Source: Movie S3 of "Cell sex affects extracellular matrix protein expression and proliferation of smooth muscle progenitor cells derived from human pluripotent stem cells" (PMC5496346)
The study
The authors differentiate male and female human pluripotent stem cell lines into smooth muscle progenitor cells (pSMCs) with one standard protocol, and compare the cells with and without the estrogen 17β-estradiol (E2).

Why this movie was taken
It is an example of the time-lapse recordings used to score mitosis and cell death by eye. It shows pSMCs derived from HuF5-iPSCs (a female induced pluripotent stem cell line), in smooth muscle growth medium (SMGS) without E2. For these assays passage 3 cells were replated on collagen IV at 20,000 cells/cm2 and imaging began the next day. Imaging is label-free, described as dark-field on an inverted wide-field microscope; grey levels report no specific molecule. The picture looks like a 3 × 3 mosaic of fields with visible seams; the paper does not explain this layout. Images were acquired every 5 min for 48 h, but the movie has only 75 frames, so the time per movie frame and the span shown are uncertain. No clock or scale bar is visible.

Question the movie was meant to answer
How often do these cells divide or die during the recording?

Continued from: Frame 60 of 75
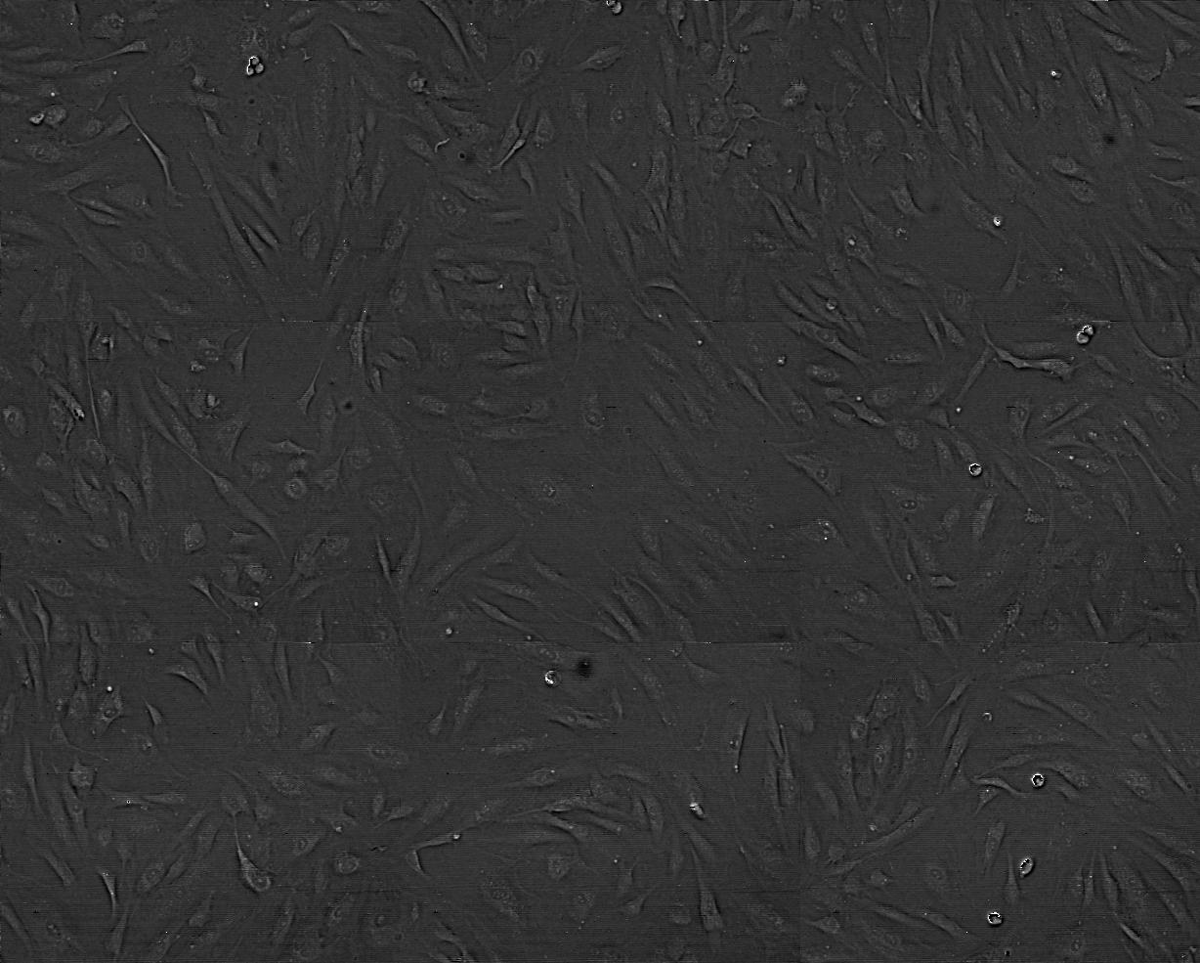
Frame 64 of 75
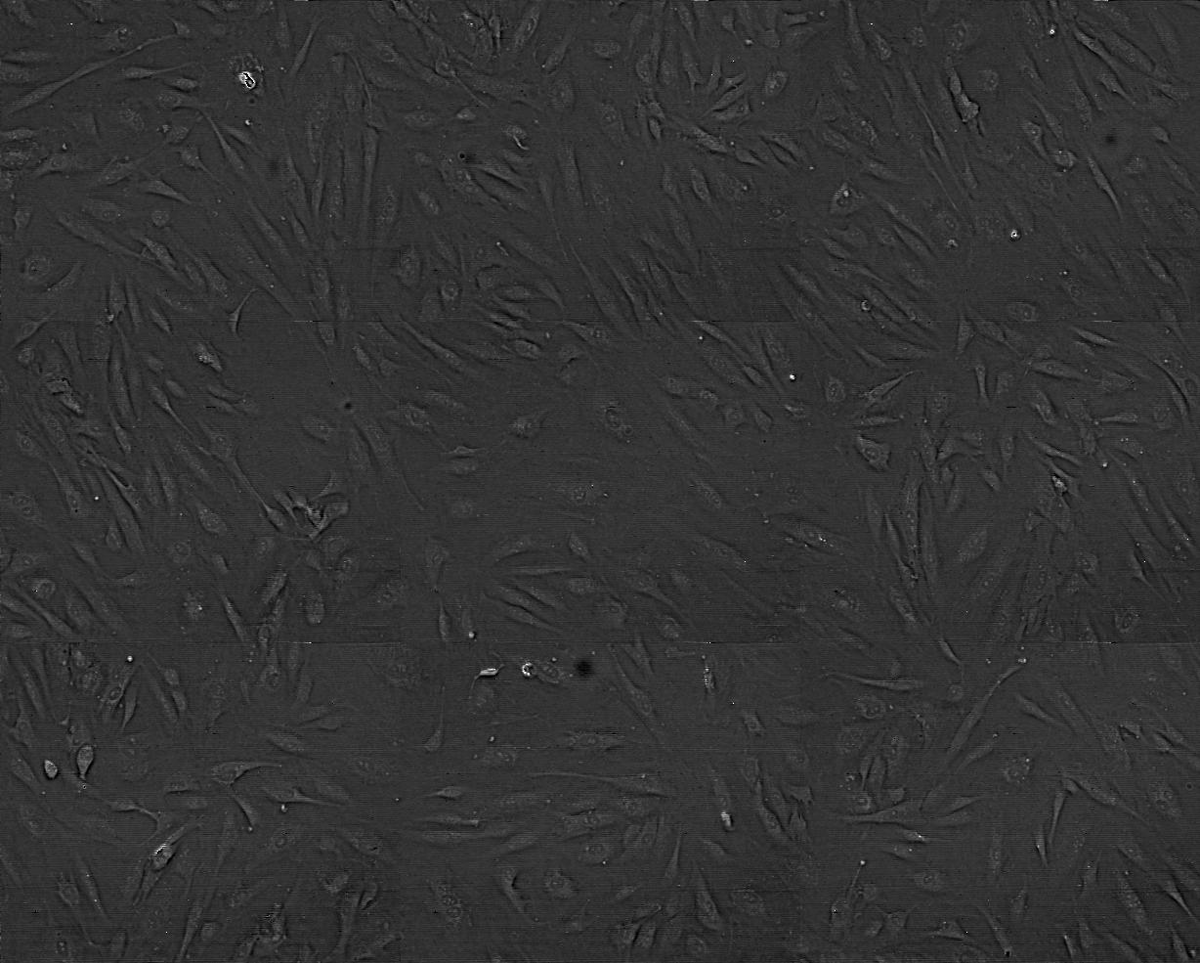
The progenitors that had rounded up on the right have left mitosis: all the smooth round cells and the touching pair there lost that form within one frame without obvious fragments. Division continues elsewhere. In the left-central field, a compact oval cell is replaced one frame later by two adjoining bodies at the same place, then by slender cells, as expected of daughters regripping the collagen. Those cells and their neighbours next draw into a wrinkled, star-shaped group, probably by actomyosin contraction, though injury is possible. A touching pair in the lower centre also comes and goes within a frame.

The upper-left pair has not respread. It stays compact, packs tightly with the dead cell beside it, and by now the three look like one bright, lobed body resting against a large, granular spread cell. Its two cells are therefore probably dying after division, or unable to regrip the collagen. Beside the lower-central remnant, a cell has pulled in to a short, bright spindle with thin trailing processes. It resembles the upper-left cell that retracted before dying, so it is the strongest new death candidate. In the lower left, an oval and a tailed cell are either separating daughters or retracting neighbours.

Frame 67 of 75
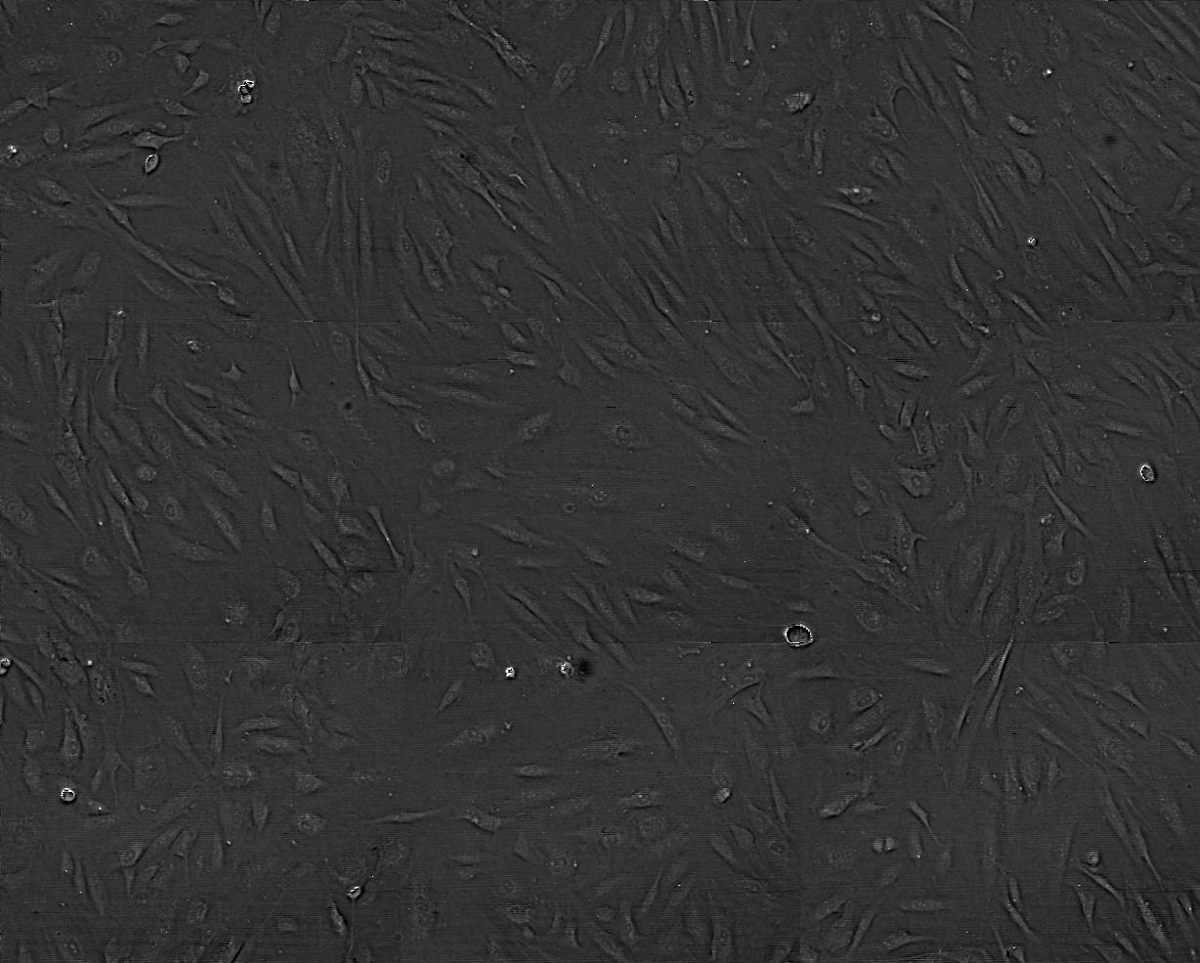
The progenitors keep cycling asynchronously. Smooth round cells in the central field and then the lower-central field each last only one sampled moment and leave no obvious fragments, as expected of mitosis, although I cannot assign their daughters. A small touching pair in the lower right-central area is probably new sisters. A large round cell low in the centre and another at the right are likely mitotic but unresolved.

The wrinkled, star-shaped group has loosened into separate, flatter cells, which favours reversible contraction and regripping over lethal injury. The lower-left oval and tailed cells also lose those shapes, but a bright round body appears near there, origin unclear. A cell nearby briefly shows vacuole-like holes, perhaps stress.

The upper-left cluster loosens from one lobed mass into its separate compact pieces again. None respreads, so they still look dead or dying, and a neighbouring spread cell probably drags them about. Beside the lower-central remnant, the tapered body loses its processes and shrinks to a small round one without respreading, which makes it one of the best-followed deaths. Another compact body, in the lower centre, stays unspread throughout, so it is a weaker candidate.

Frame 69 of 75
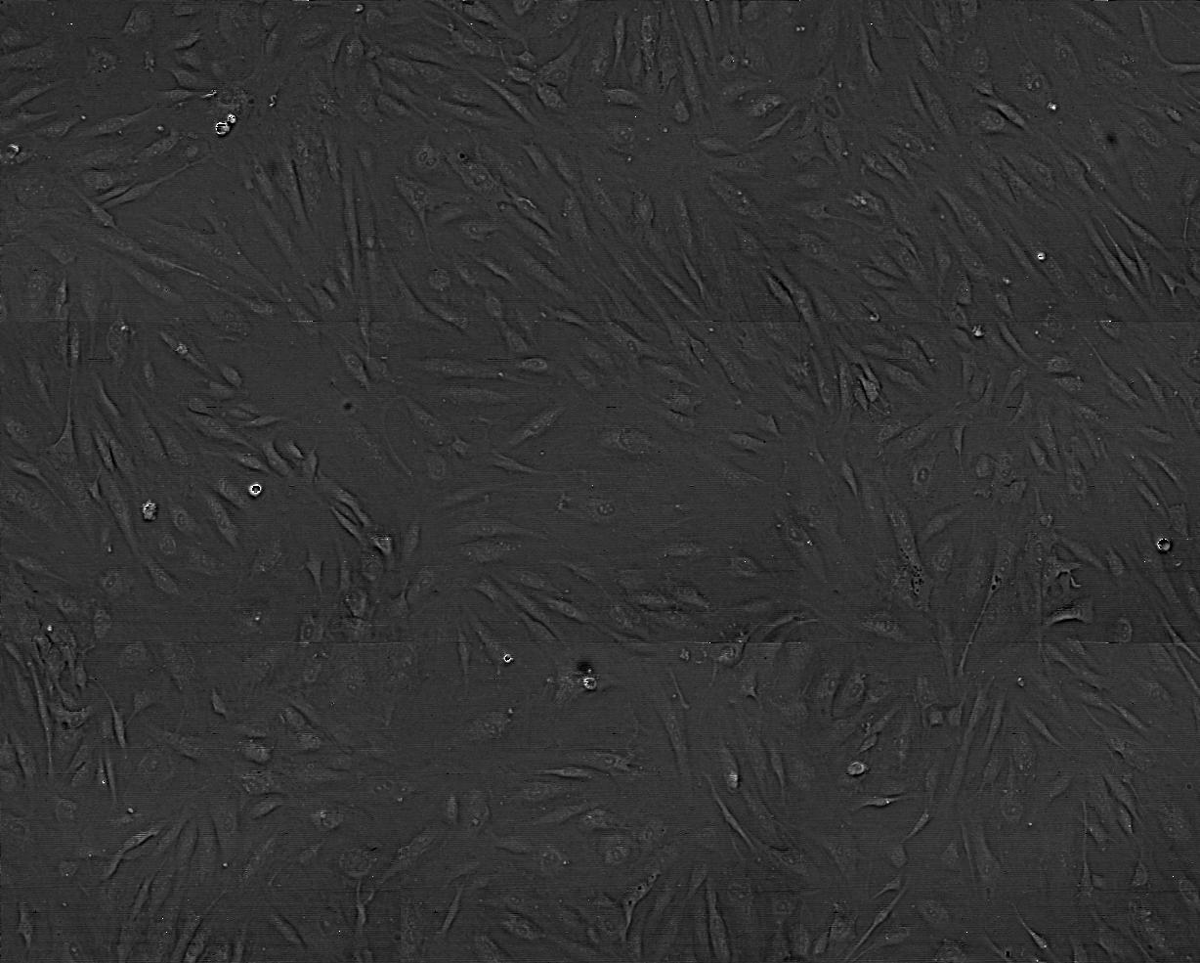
The progenitors keep dividing, and the large round cell low in the centre is now one of the best-resolved mitoses. One frame later two touching round bodies occupy its exact place, and then both are gone without fragments, as expected of cytokinesis followed by daughters regripping the collagen. A bright body in the lower left-central area likewise becomes two-lobed and then loses its compact form, and another touching pair in the right-central field lasts only one sampled moment. A smooth round cell newly present in the left fields is probably mitotic; the granular one beside it could be blebbing in late mitosis or starting to die.

Cells left of centre draw into a wrinkled group, then stretch into a looser chain, which again favours reversible contraction. Dark, vacuole-like holes now appear in a few spread cells, perhaps stress, but these cells stay attached.

The upper-left pieces drift together without spreading and the lower-central bodies persist, so both still look dead or dying. No new death can be scored.

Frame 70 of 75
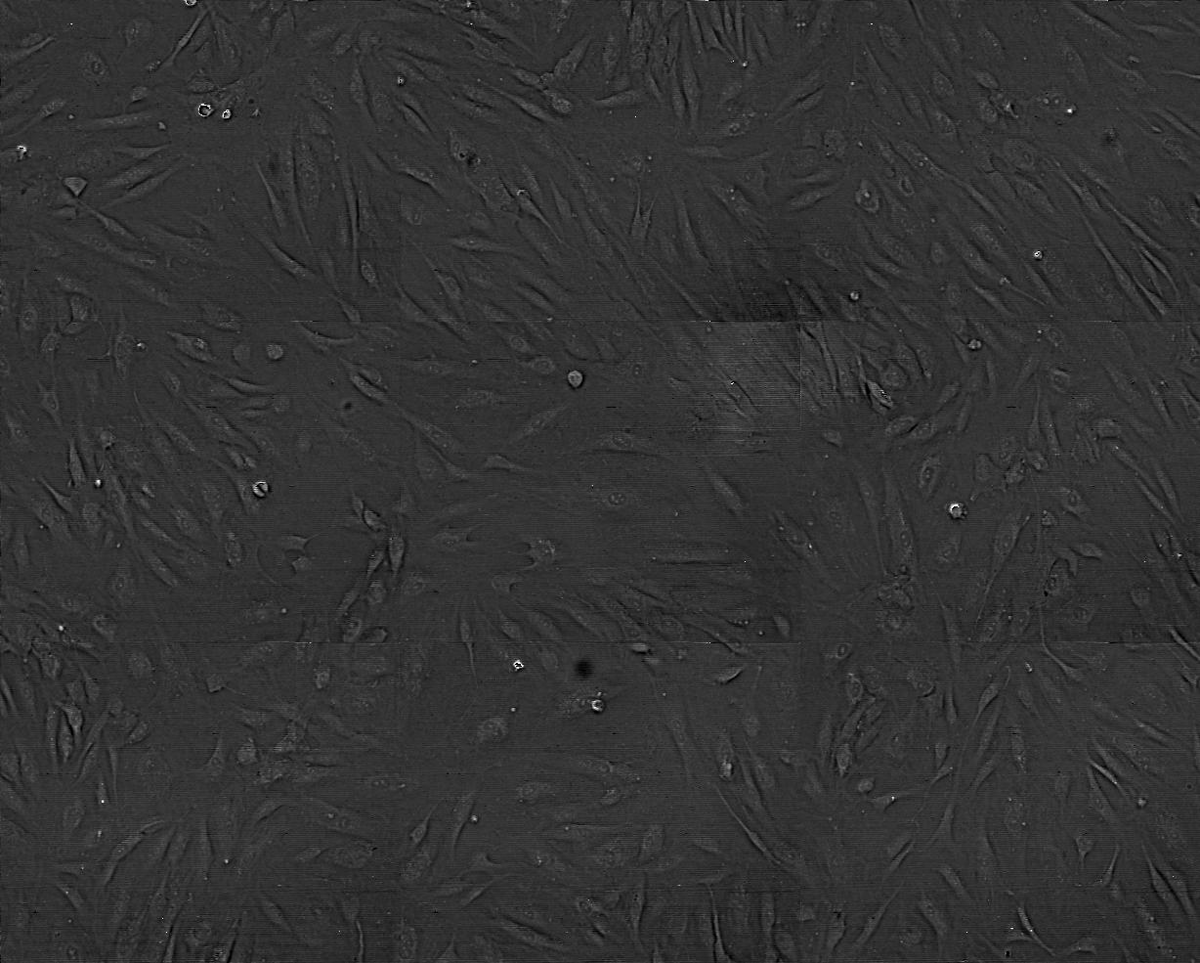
The progenitors keep turning over through mitosis, with some cells leaving the rounded state as others enter it. The round cell near the right edge has lost that form without obvious fragments, while a smooth round cell newly stands alone in the central field, as expected when a cell releases its adhesions for division. A brighter, rougher one in the right-central field could be mitotic or blebbing, so it stays open.

The smooth cell in the left fields is still compact but is now split by a dark cleft, as expected of cytokinesis. Its granular neighbour is gone as a large body; only small bright bodies lie nearby, so I cannot separate respreading from fragmentation.

The dark holes in the right-central spread cell are no longer visible, and granular, irregular cells occupy that area; reversible vacuolation or replacement by neighbours could explain this. The sudden bright patch at the mosaic seam is uneven illumination, not a cell response.

The upper-left pieces separate again without spreading, and the lower-central bodies shift slightly but stay compact. No new death can be scored.

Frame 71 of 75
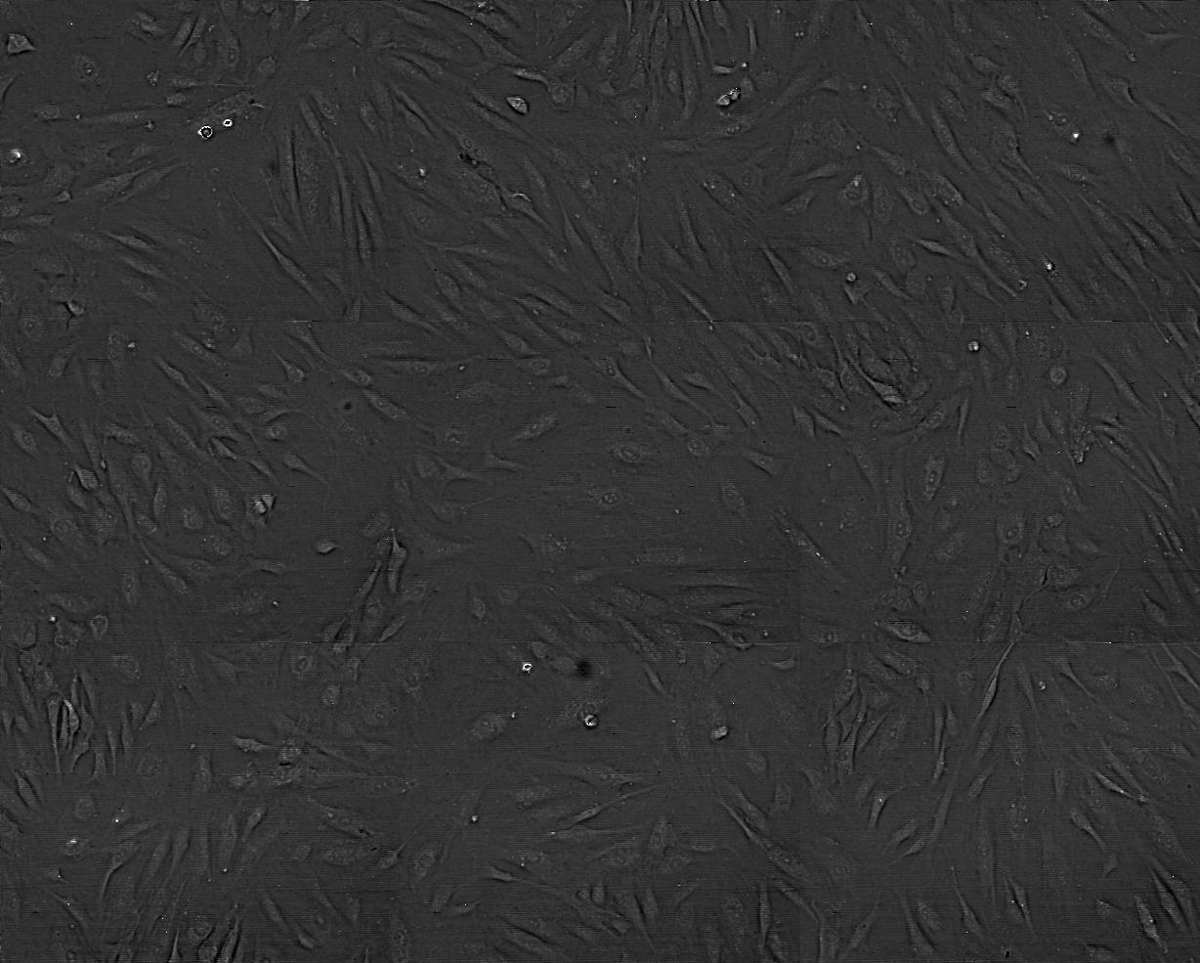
The progenitors keep leaving mitosis within about one sampled interval. The smooth round cell in the central field has lost that form, leaving no obvious fragments and only flat cells, some small, around its former place, as expected if adhesions have rebuilt; daughters cannot be assigned. The rough cell in the right-central field is also gone without evident debris, which favours mitosis with cortical blebbing over death, although detachment remains possible.

The cleft cell in the left fields is now an irregular, lobed body at nearly the same place, beside a paler, flatter part, so cytokinesis with one side starting to spread remains likely. New candidates are a two-lobed, granular body and a separate oval cell in the upper centre; neither is resolved.

The spindles under the former bright patch are intact and well spread, confirming no injury there. The upper-left pieces and the bodies beside the lower-central remnant shift without spreading. The unspread body in the lower centre, carried near the end of a spread cell, has probably moved upward with it rather than being a new rounded cell. All still look dead or dying, but no new death can be scored.

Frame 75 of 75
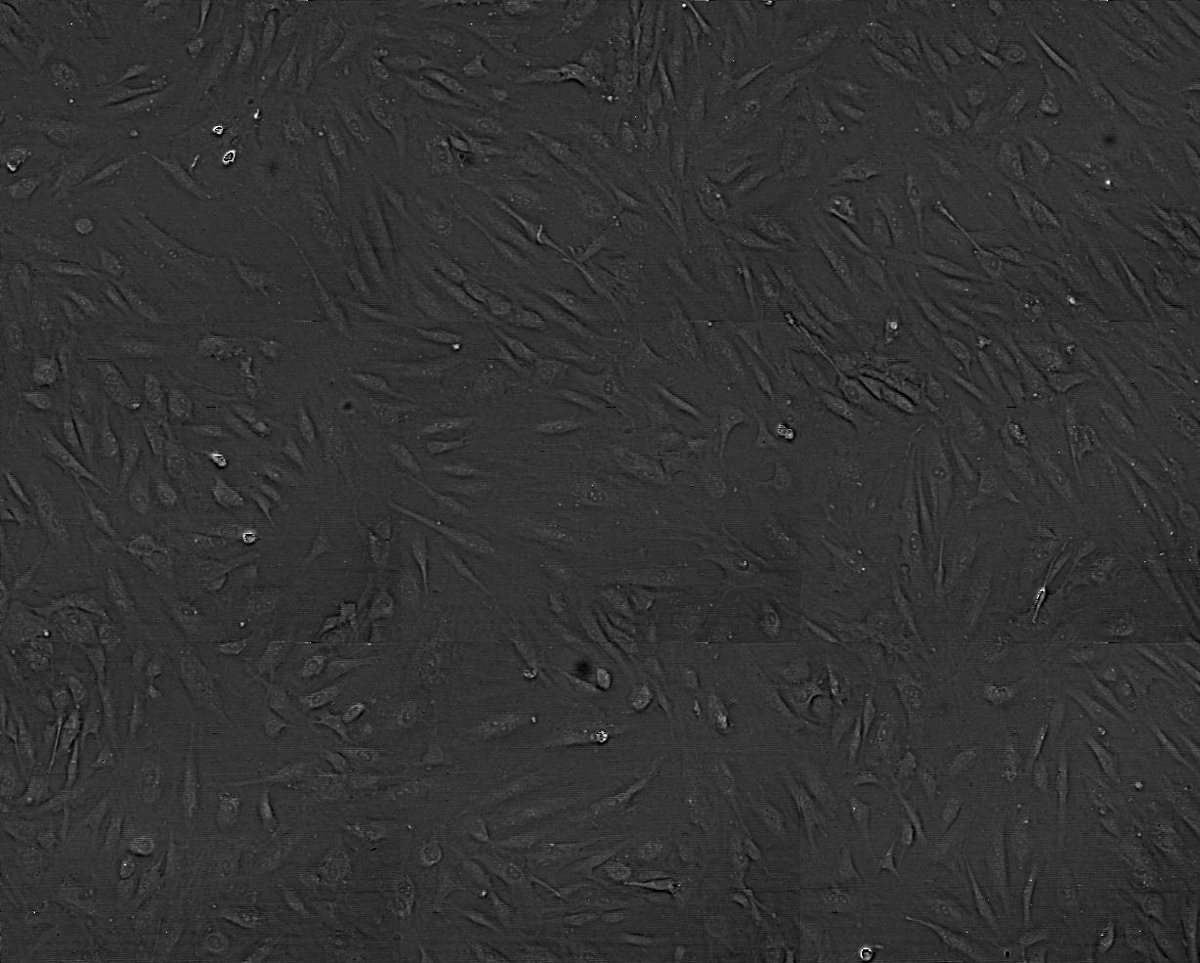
The progenitors are still dividing asynchronously as the recording ends. Touching round pairs in the left, central, upper-left and lower-left fields appear together and each last about one sampled moment, and the left pair gives way to small, flat cells, as expected of daughters regripping the collagen. Four pairs at once is the most seen clearly together, but so few could coincide by chance. The two compact cells in the upper centre also lose their rounded form quickly.

The lobed cell in the left fields behaves differently. It becomes clearly two-lobed, stays compact for several frames, and ends as a small, bright round body with no traceable spread daughters. Delayed or failed division, or death after cytokinesis began, is now at least as likely as a normal mitotic exit. A bright, contracted cell at the right and a granular cluster near the centre remain unresolved, while new round cells in the upper left and at the bottom are probably mitotic.

The upper-left pieces and lower-central bodies never respread, supporting death. Overall, without added E2, probable mitoses far outnumber convincing deaths, though sparse sampling and uncertain cell identity prevent exact rates.

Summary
The progenitors grip collagen IV, migrate and divide asynchronously while few die. If the 75 frames span 48 h, one frame is about 39 min, so these times are tentative. In frames 1–9 (about the first 5 h) they settled: many compact bodies, including rough, blebbing ones, gave way to flat spindles and polygons, and others were lost. From about frame 5 (3 h) to the end, single cells repeatedly rounded, gave way to two adjoining cells and flattened, usually within one or two frames. This fits loss of adhesion and rising cortical tension for mitosis, then cytokinesis and daughters regripping the matrix. Rounded cells were scarce at frames 8–9, 26, 40 and 55 and more common near 12, 16, 42–44, 46–48, 60 and 73, without evidence of synchrony. A few cells instead retracted to compact bodies that never respread. By frame 75 the layer looks denser than at frame 1, with spindles locally aligned; proliferation probably contributed, although cells may also have migrated in.

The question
The movie answers it partly. Division is frequent throughout: a few dozen sequences run from a round cell or touching pair to two flat cells, for example in frames 5–6, 12–14, 23–25, 36–37, 43–45, 48–52 and 67–69. A rough automated count finds about 220 large compact bodies lasting no more than two frames, roughly three per frame. That is a guide to probable mitoses, not a rate, because it includes some contracted cells and misses divisions that fall between samples. Death looks much rarer. The best-followed cases are the upper-left cell that collapsed from a thin rod to a ball (52–54), the lower-centre cell that contracted and shrank (40–46) and the cell beside it that did the same (62–67). Weaker candidates are the upper-right body that became a cluster and then a remnant (13–17), the upper-left pair that never respread (58–75) and small bodies compact from the start. Exact rates cannot be given, because cells cannot be tracked reliably, detached cells vanish and no marker confirms death. Without an E2-treated recording, the movie says nothing about E2's effect.

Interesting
1. Spindles form locally parallel streams as the layer fills: orientation coherence over roughly a cell length rises from 0.22 in frame 1 to 0.32 by frame 10, 0.35 at 46 and 0.41 at 75. The early rise goes with spreading. The later one fits contact guidance between crowded neighbours, since skin fibroblasts also align along their long axes as they reach confluence (PMC7719137). I am fairly sure of the alignment, not its cause. Orientation could be measured against density at several seeding densities, with or without N-cadherin blockade.

2. Cells drew into wrinkled, star-shaped groups and later loosened (frames 47–54 and 63–69), suggesting reversible, collective contraction. Confidence is moderate, since neighbours may have been replaced. Live actin and calcium reporters, with traction force microscopy and ROCK inhibition, would test it.

3. Two apparent divisions did not end in spread daughters. An upper-left pair (from frames 58–59) stayed compact beside a dead cell, and a cleft cell in the left fields (69–75) ended as a small compact body. They could be delayed or failed divisions, or death after mitosis, which would blur separate scoring of the two. Confidence is low. Imaging labelled chromatin and a caspase-3/7 reporter at the original 5 min interval would distinguish these.

